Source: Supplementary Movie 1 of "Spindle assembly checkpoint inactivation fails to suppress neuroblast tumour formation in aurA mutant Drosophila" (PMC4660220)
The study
The authors work on neuroblasts (neural stem cells) in the brain of Drosophila third-instar larvae. They ask how the spindle assembly checkpoint, which monitors chromosome attachment to the spindle, affects mitosis, chromosome segregation and tissue growth in mutants with spindle defects, including mutants of the Aurora A kinase gene (aurA).

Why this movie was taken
It is the wild-type reference for comparison with an aurA mutant. A dividing neuroblast in a dissected brain expresses GFP-Mad2 (green), a checkpoint protein used to follow chromosome attachment and checkpoint satisfaction, and RFP-histone H2A (red), which marks chromosomes. Three panels show the same field; judging by the colours, left is GFP-Mad2 alone, middle is RFP-histone H2A alone, right is the merge. Spinning-disk maximum-intensity projections, one Z series every 30 s. The clock is in min:s, from -03:00 to 15:00, with 00:00 set at nuclear envelope breakdown. The scale bar length is not stated for the movie (10 µm in the matching figure).

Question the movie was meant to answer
Where is Mad2 before, during and after division of a wild-type neuroblast, and how does its signal change over time relative to the chromosomes?

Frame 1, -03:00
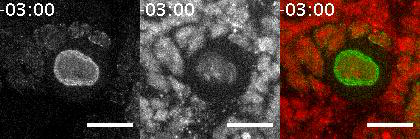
The large cell is a neuroblast, a neural stem cell that divides asymmetrically to renew itself and bud off a smaller ganglion mother cell. Its checkpoint must hold anaphase until every chromosome is attached to the spindle. From other work, unattached kinetochores recruit Mad1-Mad2 and convert Mad2 into a form that helps inhibit Cdc20, so the APC/C cannot trigger destruction of securin and cyclin B. Microtubule attachment removes Mad2, partly by dynein-driven stripping toward the poles, and the inhibition fades. GFP-Mad2 therefore reports where checkpoint signalling could occur, and this wild-type division sets the normal timing against which aurA mutants can be judged.

Three minutes before envelope breakdown, the neuroblast still keeps Mad2 in its nucleus: GFP-Mad2 fills the nucleoplasm, is enriched along a continuous rim, and is nearly absent from the cytoplasm. The rim fits Mad2 held with Mad1 at nuclear pores, as known in other interphase and prophase cells. Histone H2A is unevenly clumped, so the chromosomes are probably condensing in prophase, but no distinct Mad2 spots mark kinetochores yet. The smaller neighbouring nuclei, some probably the neuroblast's progeny, carry much less GFP-Mad2, perhaps reflecting lower expression in cells that are not about to divide.

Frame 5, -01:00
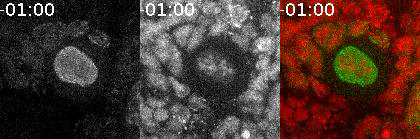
The neuroblast is releasing Mad2 from its nuclear envelope while keeping the protein inside the nucleus. The GFP-Mad2 rim, about 1.5 times as bright as the nucleoplasm at -03:00, weakens frame by frame to about 1.2 times by -01:00, so release is well under way but a rim is still visible. The nucleoplasm brightens slightly over the same time, as expected if protein leaves the rim for the interior, though the nucleus also shrinks a little. This fits Mad1-Mad2 leaving the nuclear pores. In other Drosophila cells, the kinase Mps1 phosphorylates the pore-basket protein Megator (Tpr), freeing Mad1 and Mad2 (reviewed in PMC7265330). The same step is probable here, although early pore disassembly could also contribute.

The nuclear barrier still holds: the GFP-Mad2 boundary remains sharp and the cytoplasm dark, so release from the rim starts before mixing with the cytoplasm. Inside, histone H2A resolves into coarser, more separate clumps, supporting the earlier reading of prophase condensation. No Mad2 spots stand out on the chromosomes, so kinetochore loading is either yet to begin or too weak to see against the bright nucleoplasmic pool.

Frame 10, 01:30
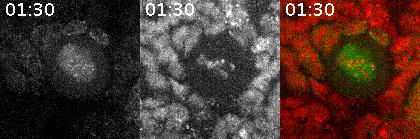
The neuroblast has opened its nucleus, and Mad2 is mixing into the cytoplasm while a fraction begins to gather at the chromosomes. The last trace of the rim goes by 00:00, and the spread that follows is gradual. GFP-Mad2 still has a fairly sharp boundary at 00:00 and 00:30; by 01:00 the edge softens and the bright area shrinks while its interior is still undimmed, and by 01:30 the interior fades and a faint haze fills the rounded cell. Dilution into the larger volume probably explains the dimming, since the neighbouring nuclei change little. Mad2 nevertheless stays about twice as bright where the nucleus was as just outside it. In other Drosophila neuroblasts, an envelope persists around the spindle although its diffusion barrier is lost (PMC8491657), and Megator is thought to help retain Mad2 there, so either could be slowing its escape.

Histone H2A has meanwhile condensed from diffuse clumps into compact chromosomes in an irregular oblique band, not yet a tidy metaphase plate. Small Mad2 specks now appear on or beside them, probably unattached kinetochores loading Mad1-Mad2 and starting checkpoint signalling. They are barely above the noise, and the fading nucleoplasmic pool may be unmasking earlier recruitment.

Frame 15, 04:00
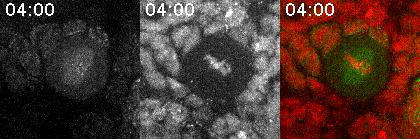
The neuroblast is drawing its chromosomes together into a metaphase plate while some kinetochores still appear to hold Mad2, so the checkpoint is probably still active. Histone H2A tightens from a ragged string of clumps into a shorter, denser oblique bar. A loop projecting from one end at 02:30 to 03:00, probably chromosome arms or a chromosome not yet fully aligned, is largely drawn in by 03:30, as expected if microtubules are capturing and congressing the last chromosomes.

Mad2 specks on the chromosomes now rise above the noise in almost every frame from 02:00 to 04:00, supporting the earlier reading of kinetochore recruitment. Two or three remain at 04:00, nearly as bright as at 03:00. They may be fewer, which would fit attachment clearing kinetochores one by one, but they are too small and close together to count reliably.

The remaining Mad2 pool also changes shape. At 01:30 it was still longest along the chromosome band, like the old nucleus; from 03:00 it is longest across the plate and forms a lobe on each side. That is the outline of a spindle, so Mad2 is probably being held in the spindle region, though neither microtubules nor membranes are labelled. The sister chromatids have not separated, so anaphase has not begun.

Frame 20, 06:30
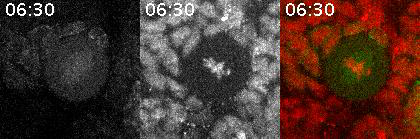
The neuroblast is holding its chromosomes in metaphase while Mad2 leaves the kinetochores, so the checkpoint is probably close to being satisfied. One or two dimmer GFP-Mad2 specks still sit at the chromosomes through 05:00 and 05:30, but none stands above the noise at 06:00 or 06:30. Microtubule attachment has probably stripped Mad2 from the last kinetochores, although a weak remnant could go undetected. The haze around the chromosomes also fades but does not vanish: at 06:30 the spindle region is still brighter than the cytoplasm. The neighbouring nuclei hold their GFP-Mad2 steady, so mixing into the cytoplasm probably explains this better than bleaching does.

Histone H2A stays in one oblique mass with no separation into two sets, so cohesin still holds the sister chromatids together. The plate does not stay as compact as at 04:00: arms project from its side and one end from 04:30, and a bright knob persists at that end to 06:30. These are probably long arms lying outside the plate while their centromeres are held within it, though a poorly aligned chromosome is possible. If Mad2 is indeed gone, the delay before anaphase would reflect the time the APC/C needs to destroy securin and cyclin B.

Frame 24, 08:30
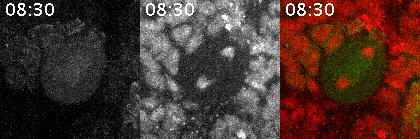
The neuroblast has satisfied its checkpoint and entered anaphase, separating its sister chromatids between 07:00 and 07:30. The APC/C has presumably been released to destroy securin, freeing separase to cleave cohesin. Histone H2A opens from one mass into a hollow oval by 07:30, probably centromeres leading toward opposite poles while long arms still span the gap. Two distinct sets are apart by 08:00 and farther apart but more compact by 08:30, with most of the movement early. The mutual separation is clean, with no lagging chromosome or persistent bridge, favouring the reading that the earlier knob was an arm lying outside the plate.

GFP-Mad2 shows no distinct kinetochore spots before or during separation, consistent with removal preceding anaphase. A diffuse excess persists between the chromatid sets, probably protein retained in the spindle region rather than active checkpoint signalling. The cell also lengthens along the separation axis by 08:30, as expected if spindle elongation has begun, but no clear cleavage furrow is visible.

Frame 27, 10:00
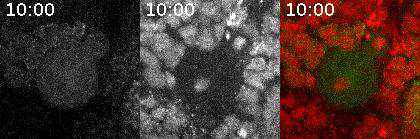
The neuroblast is moving from late anaphase into asymmetric cytokinesis, pinching off a small ganglion mother cell while keeping most of the cytoplasm. The two chromatid sets keep moving apart at about 2 µm per minute, from roughly 8 to 11 µm if the scale bar is 10 µm, probably by spindle elongation (anaphase B). The cell develops a shoulder by 09:00 to 09:30, and by 10:00 a clear furrow sets off a small lobe from the large, rounded neuroblast. In other neuroblast studies, myosin clears first from the apical cortex under polarity control, so that side expands and pushes the furrow basally, while the spindle stabilizes the furrow and helps complete it (PMC4544045). Both probably act here, though neither is labelled.

Each lobe holds one chromatin mass, with no bridge resolved through the furrow. By 10:00 the neuroblast's histone H2A mass is broader and dimmer while the daughter's stays compact. This may be early decondensation, but reorientation or a focus change could look similar.

GFP-Mad2 evens out as its excess between the chromatid sets fades, supporting retention in the spindle region that ends as the spindle disassembles. Neither chromatin mass accumulates Mad2, so nuclear import has not visibly resumed.

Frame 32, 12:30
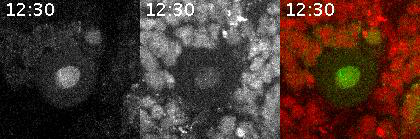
The neuroblast and its daughter are leaving mitosis, rebuilding nuclei that pull Mad2 back out of the cytoplasm. GFP-Mad2 is still nearly even at 11:00, appears faintly on one side of the neuroblast's chromatin at 11:30, fills a sharp-edged nucleus by 12:00, and keeps rising as that nucleus grows through 12:30. The cytoplasm dims as the nucleus brightens, so this is mainly redistribution, probably active import through newly assembled pores once the envelope seals. In other neuroblasts sealing comes about 200 s after anaphase onset (PMC8491657), and import here becomes visible about 4 to 4.5 minutes after it, which fits. It is not renewed checkpoint signalling: Mad2 fills the nucleoplasm without kinetochore-like spots, and no continuous rim like that of prophase is clear yet.

Histone H2A in the neuroblast goes on spreading and dimming, supporting the earlier reading of decondensation. The daughter regains nuclear Mad2 at the same time, 11:30 to 12:00, but its chromatin stays compact until about 11:00 and loosens only as Mad2 enters. The two sister genomes therefore unpack on different schedules, as known in neuroblasts, where the stem cell's chromatin spreads into the larger nucleus. The daughter's nucleus remains smaller and accumulates less Mad2. Its small share of cytoplasm probably offers less protein to import per nuclear volume, although slower import is possible.

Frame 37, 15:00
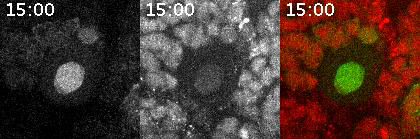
The neuroblast is enlarging its new nucleus and still importing Mad2, returning to an interphase-like state. Its nucleus grows steadily from a small, slightly irregular body at 12:30 to a larger, smooth oval by 15:00, with nearly twice the profile area. GFP-Mad2 brightens until about 13:00 and then holds level while the nucleus keeps swelling and the cytoplasm darkens, so total nuclear Mad2 must still be rising. Import of many proteins, together with added envelope membrane, probably drives the swelling. Histone H2A becomes faint and nearly even across this volume, as expected if chromatin decondenses further.

The daughter's nucleus, by contrast, hardly grows after 12:30, and its GFP-Mad2 rises only slightly to 13:00 and then levels off, far below the neuroblast's. This matches other neuroblast divisions, in which the stem cell's nucleus expands on a large reserve of ER and nuclear membrane while the closing furrow cuts the daughter off from it (PMC8491657). A small cytoplasmic supply of Mad2 may also limit the daughter, but the movie cannot separate these causes.

No kinetochore-like specks return, and no clear rim marks Mad2 at nuclear pores, unlike at -03:00. Mad1-Mad2 docking at the pores may lag behind bulk import, or be hidden by the bright nucleoplasm.

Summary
The spindle checkpoint delays anaphase until chromosomes attach to the spindle; Mad2 is its diffusible inhibitor's precursor, activated at unattached kinetochores. At -03:00 the neuroblast held GFP-Mad2 in its nucleus, enriched along the envelope. The rim weakened through -01:00 and was gone by 00:00, while the nucleus still excluded the cytoplasm. After envelope breakdown at 00:00, Mad2 mixed gradually into the cytoplasm while chromosomes condensed and gathered; the remaining pool took a spindle-like shape by 03:00. Faint Mad2 specks appeared at the chromosomes by 01:30, were clearest at 02:00–04:00, dimmed through 05:30, and were not distinct at 06:00. Sister chromatids separated at 07:00–07:30, presumably once the APC/C had triggered cohesin cleavage, and moved apart without visible lagging. By 10:00 a furrow set off a small daughter, probably a ganglion mother cell. Both cells then rebuilt nuclei, the neuroblast's chromatin loosening before its daughter's, and both imported Mad2 from 11:30–12:00. By 15:00 the neuroblast's nucleus had enlarged and was again rich in Mad2, without a clear rim; the daughter's stayed small and dim.

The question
Largely answered for this cell. The movie clearly shows Mad2's bulk cycle: nuclear and at the envelope before division (-03:00), dispersing after envelope breakdown (00:30–01:30), mostly diffuse with an excess in the spindle region through metaphase (06:30), nearly even in cytokinesis (10:00–11:00), and nuclear again afterward (12:00–15:00). Relative to the chromosomes, specks at 01:30–05:30 fit transient kinetochore recruitment, and their absence at 06:00–06:30, before anaphase at 07:00–07:30, fits checkpoint satisfaction. The specks exceed the noise in most frames from 02:00 to 04:00 but are weak; in the companion aurA movie much stronger chromosome-associated spots last beyond 17 minutes, so the reporter can mark kinetochores. No centromere marker confirms their position, and a few Mad2 molecules could remain unseen. A delay of about 1–2 minutes between loss and anaphase is therefore only an estimate, from one cell sampled every 30 s.

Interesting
First, Mad2 leaves the envelope before the nucleus opens. This could mean regulated release from pores, perhaps by Mps1, rather than passive loss through disassembly. The order is clear; the mechanism is a guess. Imaging Mad2 with Megator and a nuclear-import reporter, with and without Mps1 inhibition, would test it.

Second, Mad2 lingers around the chromosomes after envelope breakdown in a spindle-shaped zone, and a faint excess lies between the separating chromatids. A spindle matrix containing Megator (PMC6261614) or the envelope that persists in neuroblast mitosis (PMC8491657) may concentrate it. I am confident of the early enrichment, less of the later one. FRAP, a membrane marker, Megator depletion and an inert GFP control would separate binding from slow diffusion or organelle exclusion.

Third, the neuroblast's nucleus regains far more Mad2 and keeps growing while its daughter's does not. Unequal nuclear growth is known in these cells and depends on unequal membrane supply (PMC8491657); whether Mad2 simply follows nuclear growth, or is limited by cytoplasmic share, import rate or focal depth, is open. Measuring total Mad2 per cell and a neutral import reporter, including in neuroblasts forced to divide equally, would distinguish these.

